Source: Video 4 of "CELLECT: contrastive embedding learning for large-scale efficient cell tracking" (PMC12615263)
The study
The authors present CELLECT, a deep-learning method for tracking cells in 3D time-lapse images, and compare it with existing software on several kinds of data.

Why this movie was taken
It is the neuroscience test. The brain of a living adult female Drosophila (nSyb-Gal4, UAS-nls-GCaMP6s) is imaged by two-photon synthetic aperture microscopy during spontaneous activity, while the tissue deforms. Neurons carry the calcium sensor GCaMP6s, brighter when calcium rises. The field covers the left central brain and part of the optic lobe. a: projection (XY, with XZ strip) and neuron positions from CELLECT, Imaris and TrackMate-Weka. b: neurons classed as fully (green) or partially (red) tracked; progress bar 7 to 100 min. c: activity heatmaps, one row per neuron (ΔF/F, blue 0 to green 1). d: one neuron, with circles and traces in cyan (CELLECT), orange (Imaris) and green (TrackMate-Weka). e: five neurons followed by CELLECT. The full recording is 14,800 frames over 6,413 s (about 0.43 s per frame). Scale bars 50 µm (a), 5 µm (d, e); time bars 5 min.

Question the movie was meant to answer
How do the three methods compare in following individual neurons and reading their calcium activity while the brain tissue deforms?

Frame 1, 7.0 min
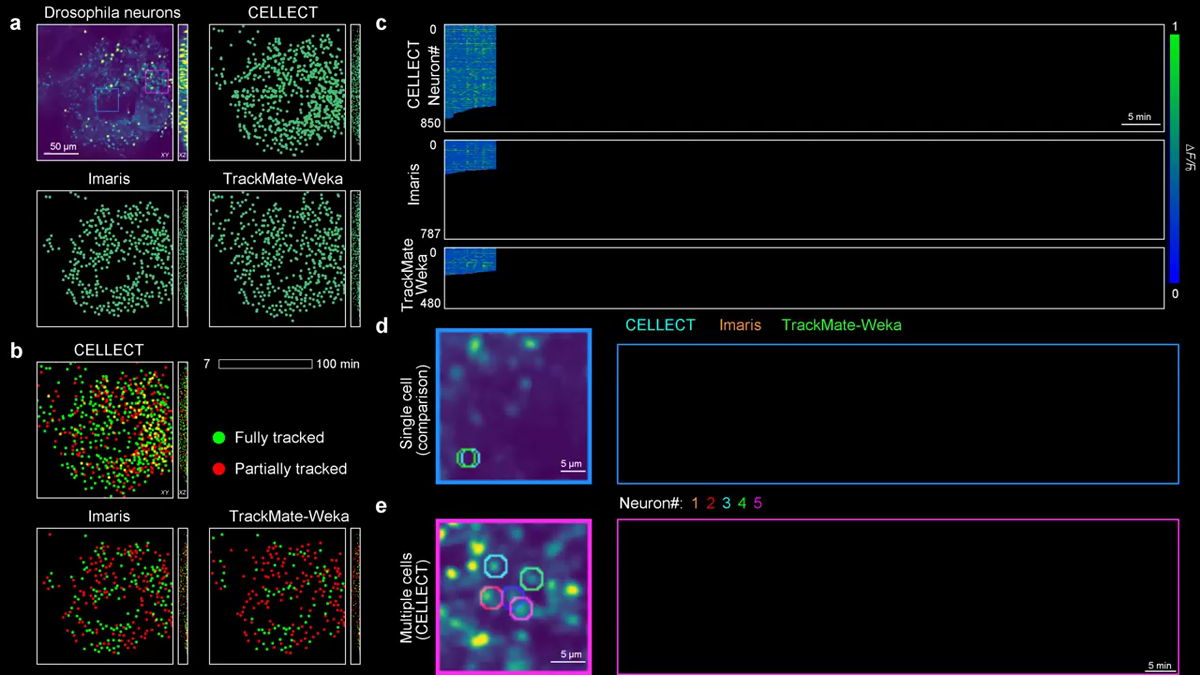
Neurons in the living fly's left central brain and part of its optic lobe are spontaneously active here, each reporting calcium from its nucleus. nSyb-Gal4 drives the sensor in nearly all neurons, and the nuclear localisation signal confines it to the cell body, so each neuron appears as a compact spot. In insect brains, cell bodies form a rind around a synaptic neuropil (PMC7722839); the sparsely marked centre of the neuron map, ringed by hundreds of positions, is probably such a neuropil. When a neuron fires, calcium enters through voltage-gated channels and spreads into the nucleus, which in hippocampal neurons it crosses freely (PMC1950097), and there it binds GCaMP6s and brightens it. This signal is slower than the spikes, so it reports bouts of activity rather than single spikes.

At 7 min a few nuclei are bright and most are dim, though expression level and depth also affect raw brightness. ΔF/F over the opening minutes is mostly low. Streaks of higher calcium in separate rows suggest largely individual activity, but faint shared bands near 3, 4 and 5.5 min cross many rows with all three trackers, so some input or motion is already common to the population. The singled-out neuron is dim, and the overlapping circles show the methods starting from about the same cell. Because neighbours lie only micrometres apart, tissue deformation could swap one cell's calcium history for another's, which is what the recording will test.

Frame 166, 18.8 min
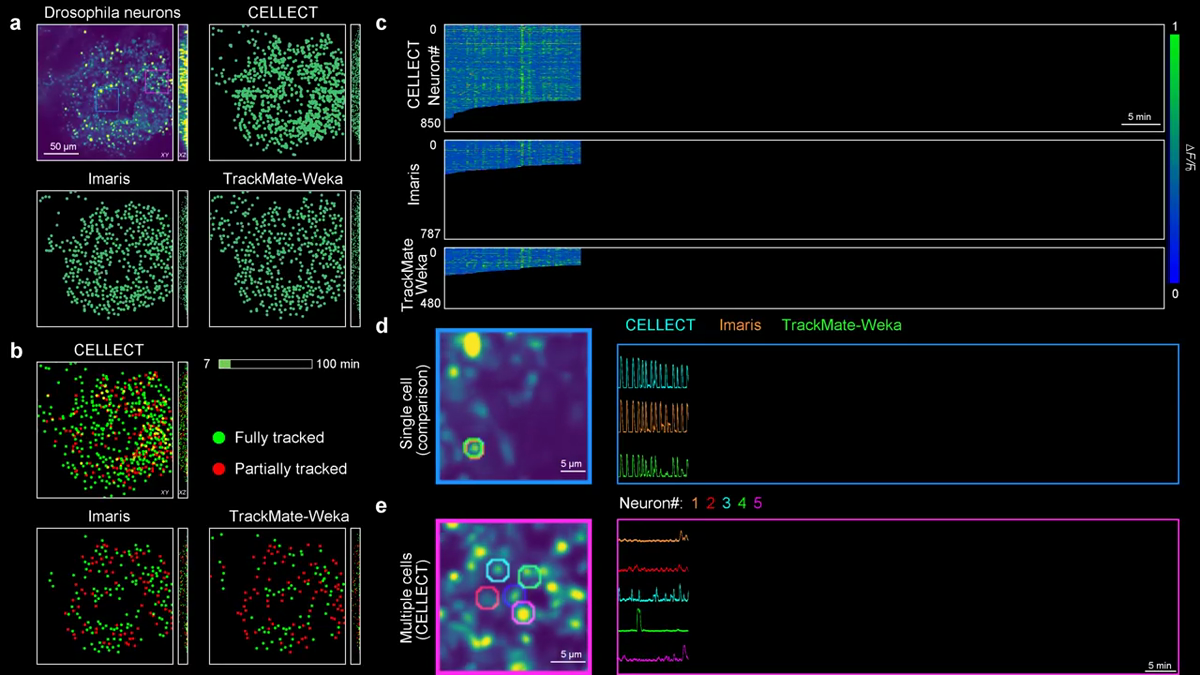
Much of the neuronal population was apparently recruited together near 11 and 12 min, when ΔF/F rose across many rows and then fell back, far more strongly than in the faint earlier bands. Both episodes appear with all three trackers, so swapped identities alone are an unlikely cause. Walking and other movement raise activity across the whole fly brain (PMC10168698), so a shared arousal or movement-related input is plausible. However, the raw projection shows no equally clear flash, perhaps because overlapping depths dilute it. The five-neuron field did not visibly jump sideways then, but motion in depth remains possible.

Individual neurons kept distinct patterns. The singled-out cell surged about every 50 seconds and returned to baseline between surges, far slower than GCaMP6s kinetics alone would impose, so it probably alternates between bursting and quiet. Neuron 3 made small repeated transients, and neurons 1 and 5 became active near 17 to 18 min. Neuron 4's single flat-topped rise near 10.5 min is doubtful: an intensely bright nucleus appeared at the rim of its circle for that half minute while the nucleus inside barely changed, so the plateau is probably a neighbour's calcium.

The trackers' circles separated near 14.9 min and later rejoined, and TrackMate-Weka reports several weaker peaks. That probably reflects sampling off the nucleus, not weaker firing. Shortening rows mark lost tracks, not dying neurons.

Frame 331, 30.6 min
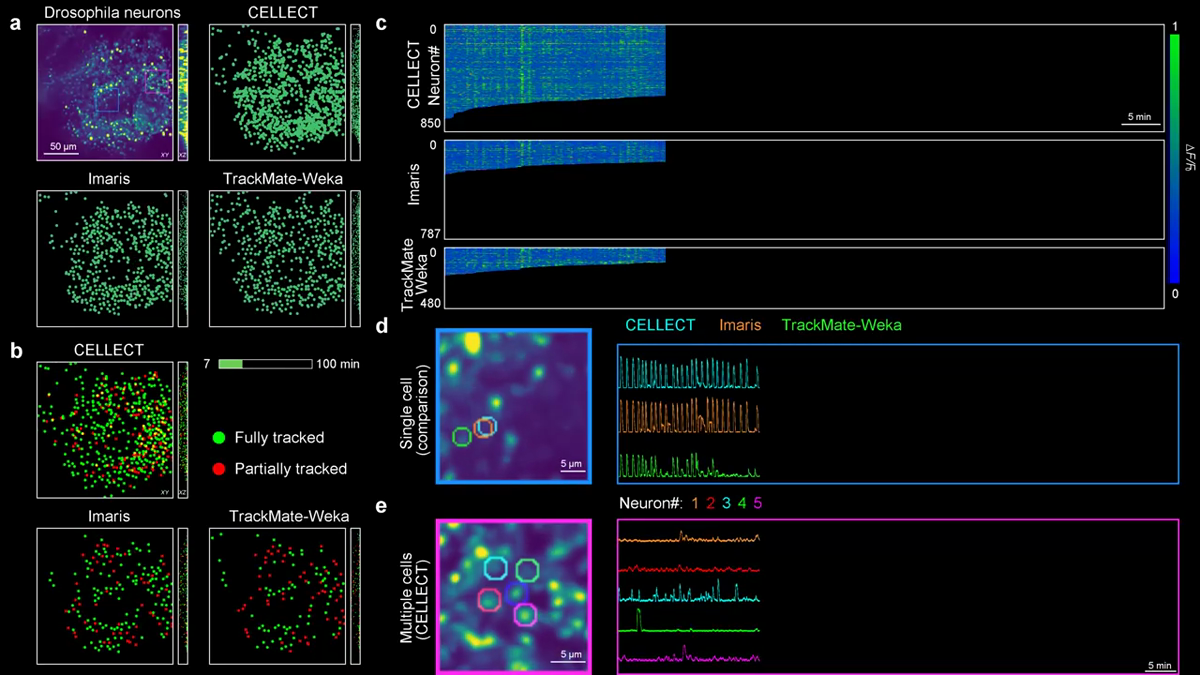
The singled-out neuron kept surging about once a minute, and calcium fell to baseline between surges. Its circuit or intrinsic conductances therefore probably sustain recurrent bouts, though the movie cannot say which. The cell body itself was carried about 5 µm by the tissue, since its flashes moved along with CELLECT's circle. Its nearest bright neighbour was carried the same way by roughly 3 to 4 µm, while bright nuclei 15 to 20 µm away barely moved, so deformation is local and uneven.

Imaris strayed near 20.5 to 21.5 min onto a neighbouring nucleus, replaced one surge with a broad, half-height hump, and recovered when it rejoined CELLECT by about 22 min. The jump came while the singled-out nucleus was dark, which suggests that its quiet phases are when a tracker can most easily take a neighbour for it. TrackMate-Weka caught some surges until about 23 min, then mostly sat about 5 µm away and its trace sank almost flat. Since the other two still report full surges, its apparent silence is best explained by losing the nucleus rather than by the neuron going quiet.

Among the five neighbours, neuron 3 produced its tallest transients near 24 and 27 min, neurons 1 and 5 fell back after peaks near 18 min, and neuron 4 stayed flat, so close neighbours still act separately. Across the population, weaker shared bands recurred about once a minute from 24.5 to 27.5 min, none matching the 11 to 12 min episodes.

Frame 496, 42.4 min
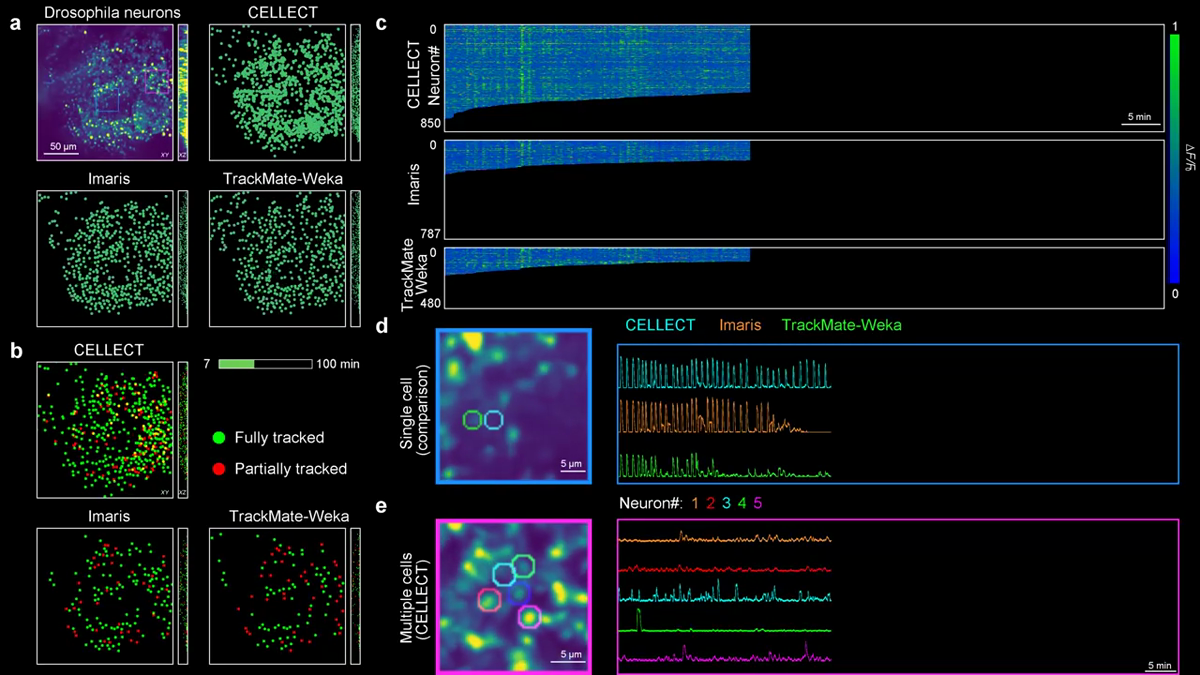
The singled-out neuron goes on bursting, but its rhythm has loosened. In CELLECT's trace the calcium surges become smaller and more widely spaced until about 36 min, then return to nearly their earlier height. Its excitatory drive or intrinsic excitability probably shifted, though partial sampling of the nucleus could also have lowered the peaks. The nucleus shone inside CELLECT's circle near 38.5 and 40.5 min and is dim now, consistent with the quiet phase between surges.

Imaris's recovery did not last. By 34 to 36 min its circle sat over a neighbouring bright nucleus and its peaks dwindled. The circle was gone by 38.5 min and the trace went flat, so this silence reflects tracking failure, not a silent neuron. TrackMate-Weka remains micrometres away and reports only small peaks.

Among the neighbours, neuron 5 had a sharp transient near 38 min that the others did not share, while neuron 3's transients shrank. The wider population shows no new strong synchronous episode.

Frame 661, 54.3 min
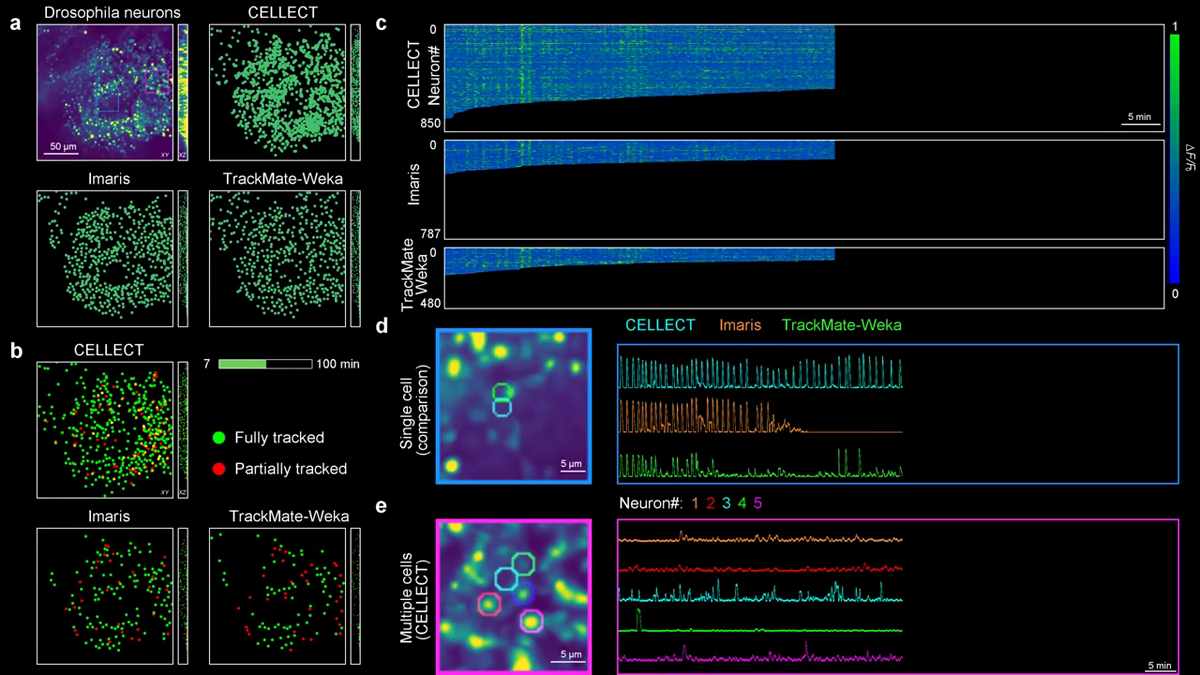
The singled-out neuron has settled back into strong recurrent bouts. In CELLECT's trace, calcium surges stay tall through this interval, spaced a little over a minute apart, with full returns to baseline. The weaker phase before 36 min was therefore reversible, arguing against a lasting decline in the cell's health or sensor, though partial sampling could still have caused it.

TrackMate-Weka now offers a useful check. Its circle lay within about 1 µm of CELLECT's near 43.7, 45.0 and 47.2 min, and each time it recorded one of this cell's tall surges. In between it hopped about 4 µm away and missed the surge at 45.4 min, which lit up inside CELLECT's circle alone. By 48 min it had moved off again, and only small signals remained. This supports the earlier reading that TrackMate-Weka's apparent silence came from missing the nucleus. Imaris stays flat, its track lost.

Among the neighbours, neuron 3 fired a cluster of transients near 42 to 44 min, then isolated ones, while neurons 2 and 4 stayed nearly flat. Neuron 5's nucleus looks bright despite only small fluctuations, probably reflecting high expression or resting fluorescence. No strong population-wide episode recurred.

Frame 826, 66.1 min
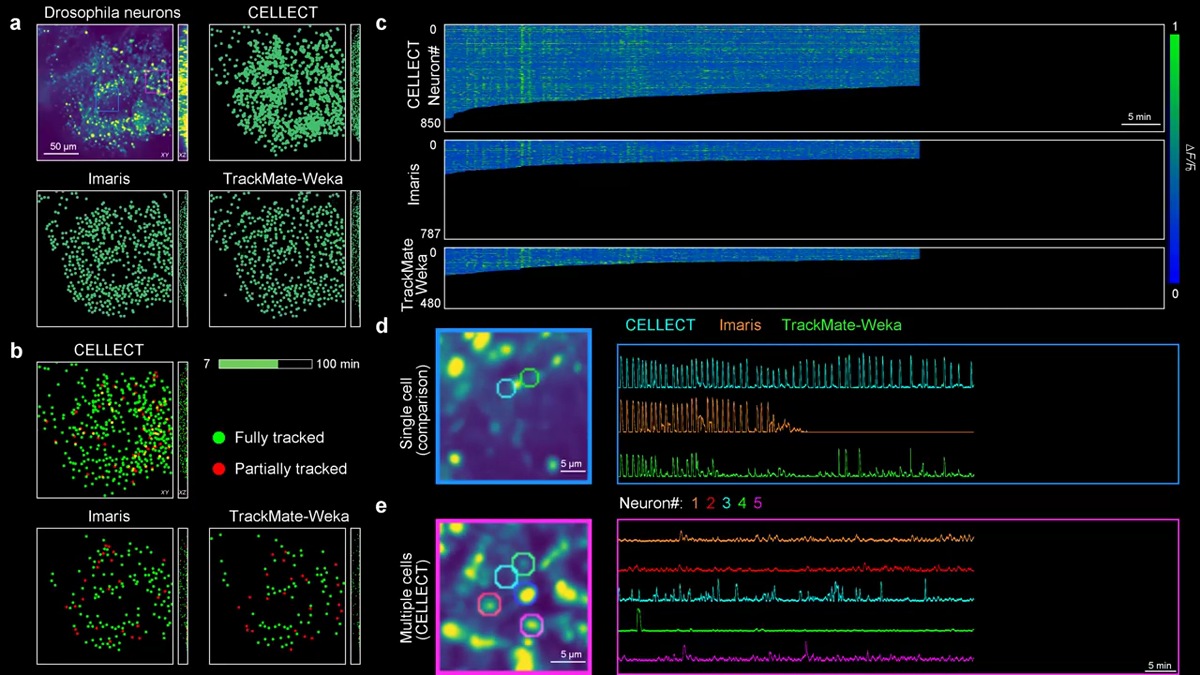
The singled-out neuron is bursting less regularly and, on average, more slowly. In CELLECT's trace many gaps between calcium surges now last 1.3 to 2.2 minutes, though pairs less than a minute apart still occur, and the latest peaks are somewhat lower. The nucleus itself flashed in step with these surges and stayed dark through the long gaps, so the slowing belongs to the cell and not to missed sampling. It probably takes longer to reach the next burst, through weaker excitatory drive or slower recovery of its own conductances.

The bright nucleus between the two circles at this moment is a neighbour that has kept its place nearby throughout. The singled-out cell fired at 65.6 and again at 66.5 min inside CELLECT's circle; while it was dark in between, the circle slid 2 to 3 µm toward that neighbour and then returned. CELLECT is therefore also vulnerable in the quiet phase, but here only briefly. TrackMate-Weka lay on or beside the same neighbour for much of 58 to 65 min, having caught this cell's surges fully or partly near 55.5, 57.5 and 61 min.

Neuron 3 fired one sharp transient at 58 min, with its nucleus lighting up inside its circle, that its neighbours did not share, while neurons 2 and 4 stayed almost flat. No strong population-wide recruitment returned.

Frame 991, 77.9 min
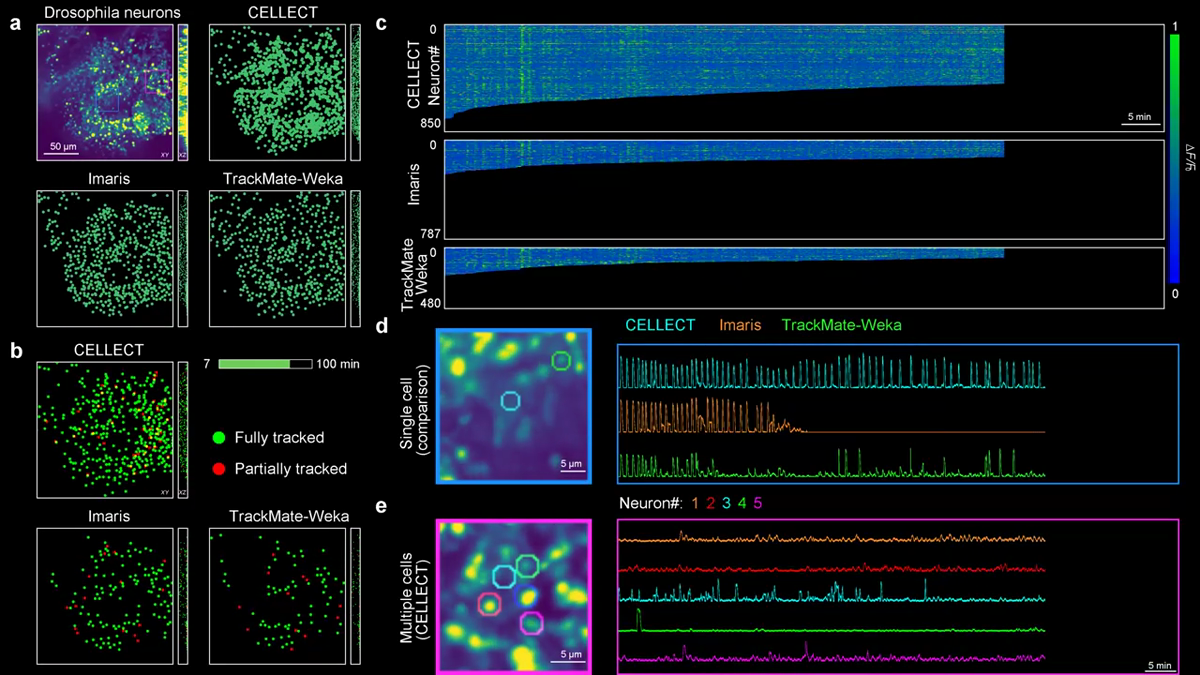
The singled-out neuron has sped up again. In CELLECT's trace, calcium surges recur at irregular gaps of about 40 to 100 seconds, shorter on average than in the slow phase before 66 min, and still fall to baseline. This fits fluctuating excitatory drive or burst recovery better than steady run-down.

TrackMate-Weka gives a second check on which cell is firing. Its circle repeatedly overlapped CELLECT's between about 68 and 72.5 min, and its trace regained tall peaks alongside CELLECT's near 68, 70 and 72.6 min. It missed the surge at 71.5 min during a brief hop away. It then separated, to more than 10 µm away by 77.9 min, and its signal sank while CELLECT still recorded full surges. This again points to a lost nucleus rather than a silent neuron.

The five neighbours show only small fluctuations, and neuron 3 made no further sharp transient. Neuron 2's nucleus looks bright although its trace is almost flat, so raw brightness here probably reflects resting calcium, expression or focus more than bursts. Across the population, ΔF/F has crept up since about 67 min, with shared bands near 74 and 75 min as strong as those at 24 to 27 min but far weaker than at 11 to 12 min.

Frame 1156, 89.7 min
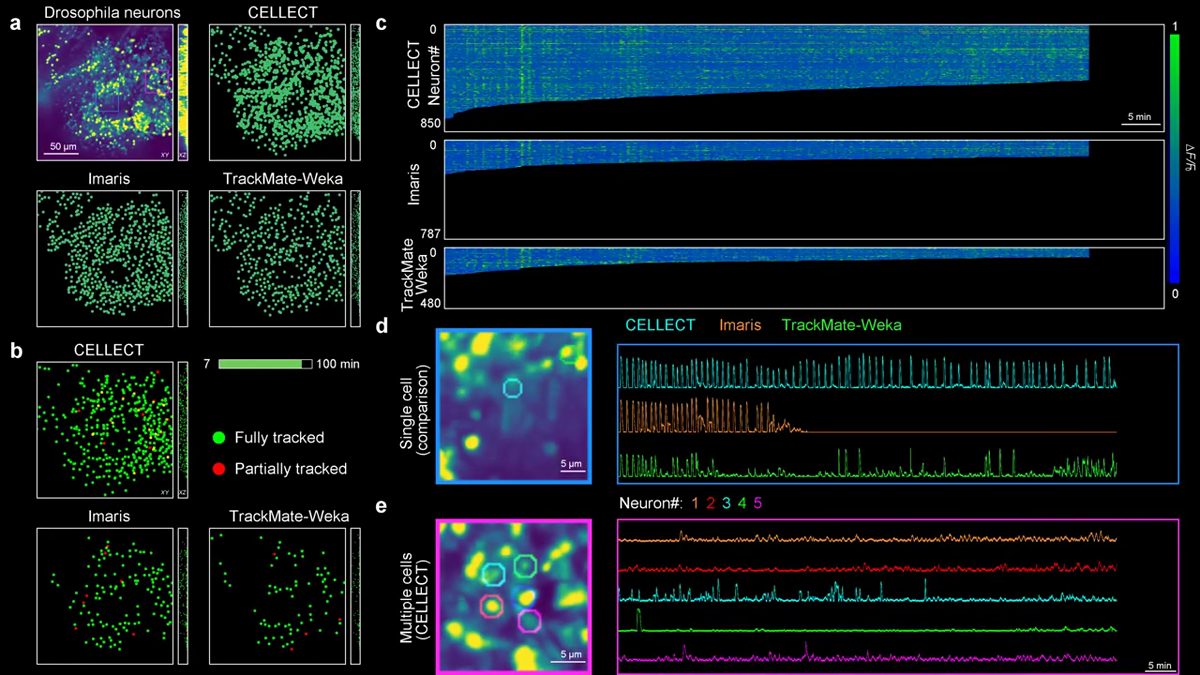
The singled-out neuron keeps its strong recurrent bursting after its longest pause. No surge came between about 80.8 and 83.1 min in the trace, and its nucleus stayed dark inside CELLECT's circle throughout, so the pause is real. The surge that ended it was the lowest of this interval, and taller ones followed at gaps of 0.7 to 1.7 minutes. Its nucleus lit up inside CELLECT's circle at 87.8 min and is dim now, a direct match between cell and trace. The earlier decline in peak height was therefore not lasting exhaustion, and varying drive or sampling remains more likely.

TrackMate-Weka now makes a different error. From about 79 to 80 min its trace fills with irregular, often sizeable fluctuations that do not follow CELLECT's bursts, while its circle lies among bright nuclei about 14 µm away. This is probably other neurons' calcium assigned to this cell, false activity rather than false silence.

Neuron 1 becomes slightly more active near 85 to 87 min, while neurons 3 and 4 remain quiet. Raw brightness of the whole projection has more than doubled since the start, unevenly from region to region, and neuron 5's nucleus has dimmed against that trend, so a uniform gain change alone is an unlikely cause. ΔF/F across many rows is also somewhat raised, but without a strong synchronous band; slowly rising resting calcium and tissue shifting in depth could both contribute.

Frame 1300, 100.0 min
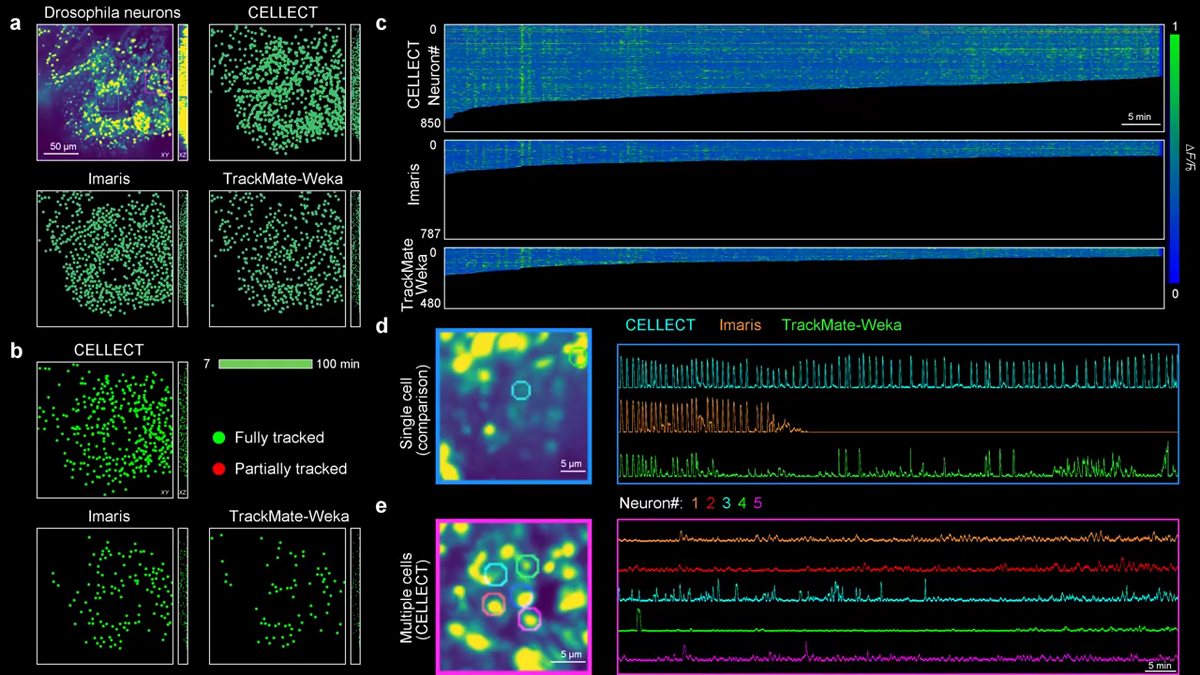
The singled-out neuron ends the recording still bursting strongly. In CELLECT's trace, its calcium surges recur a little over a minute apart, with peaks at or above those near 85 min and returns to baseline between them. Its nucleus lit up inside CELLECT's circle at 96.6, 98.1, 98.9 and 99.8 min and is dim again now, so cell and trace still match. By now the tissue has carried it about 17 µm from where it began, together with its nearest neighbour, while some nuclei to one side moved less than 3 µm. Recovery after the slower phases favours fluctuating drive or excitability over run-down, though the movie cannot separate circuit input from intrinsic conductances.

TrackMate-Weka's tall late peak, near 98 min, came while its circle lay on a bright nucleus about 14 µm away, so it probably belongs to another neuron.

Neuron 2 made its largest rise near 91 min. Neuron 3's trace shows renewed transients from about 90 min, but a bright nucleus now touches its circle's edge, so these may be a neighbour's. Neuron 4 stayed quiet. The population's mean ΔF/F is the highest since the 11 to 12 min episodes and raw brightness is nearly three times that at 7 min, yet no single strong synchronous episode returned; the simultaneous dip at the very end is probably an edge effect. CELLECT retains a little over half its initial rows, and far more rows than the others, so its view of the population's activity is the most complete.

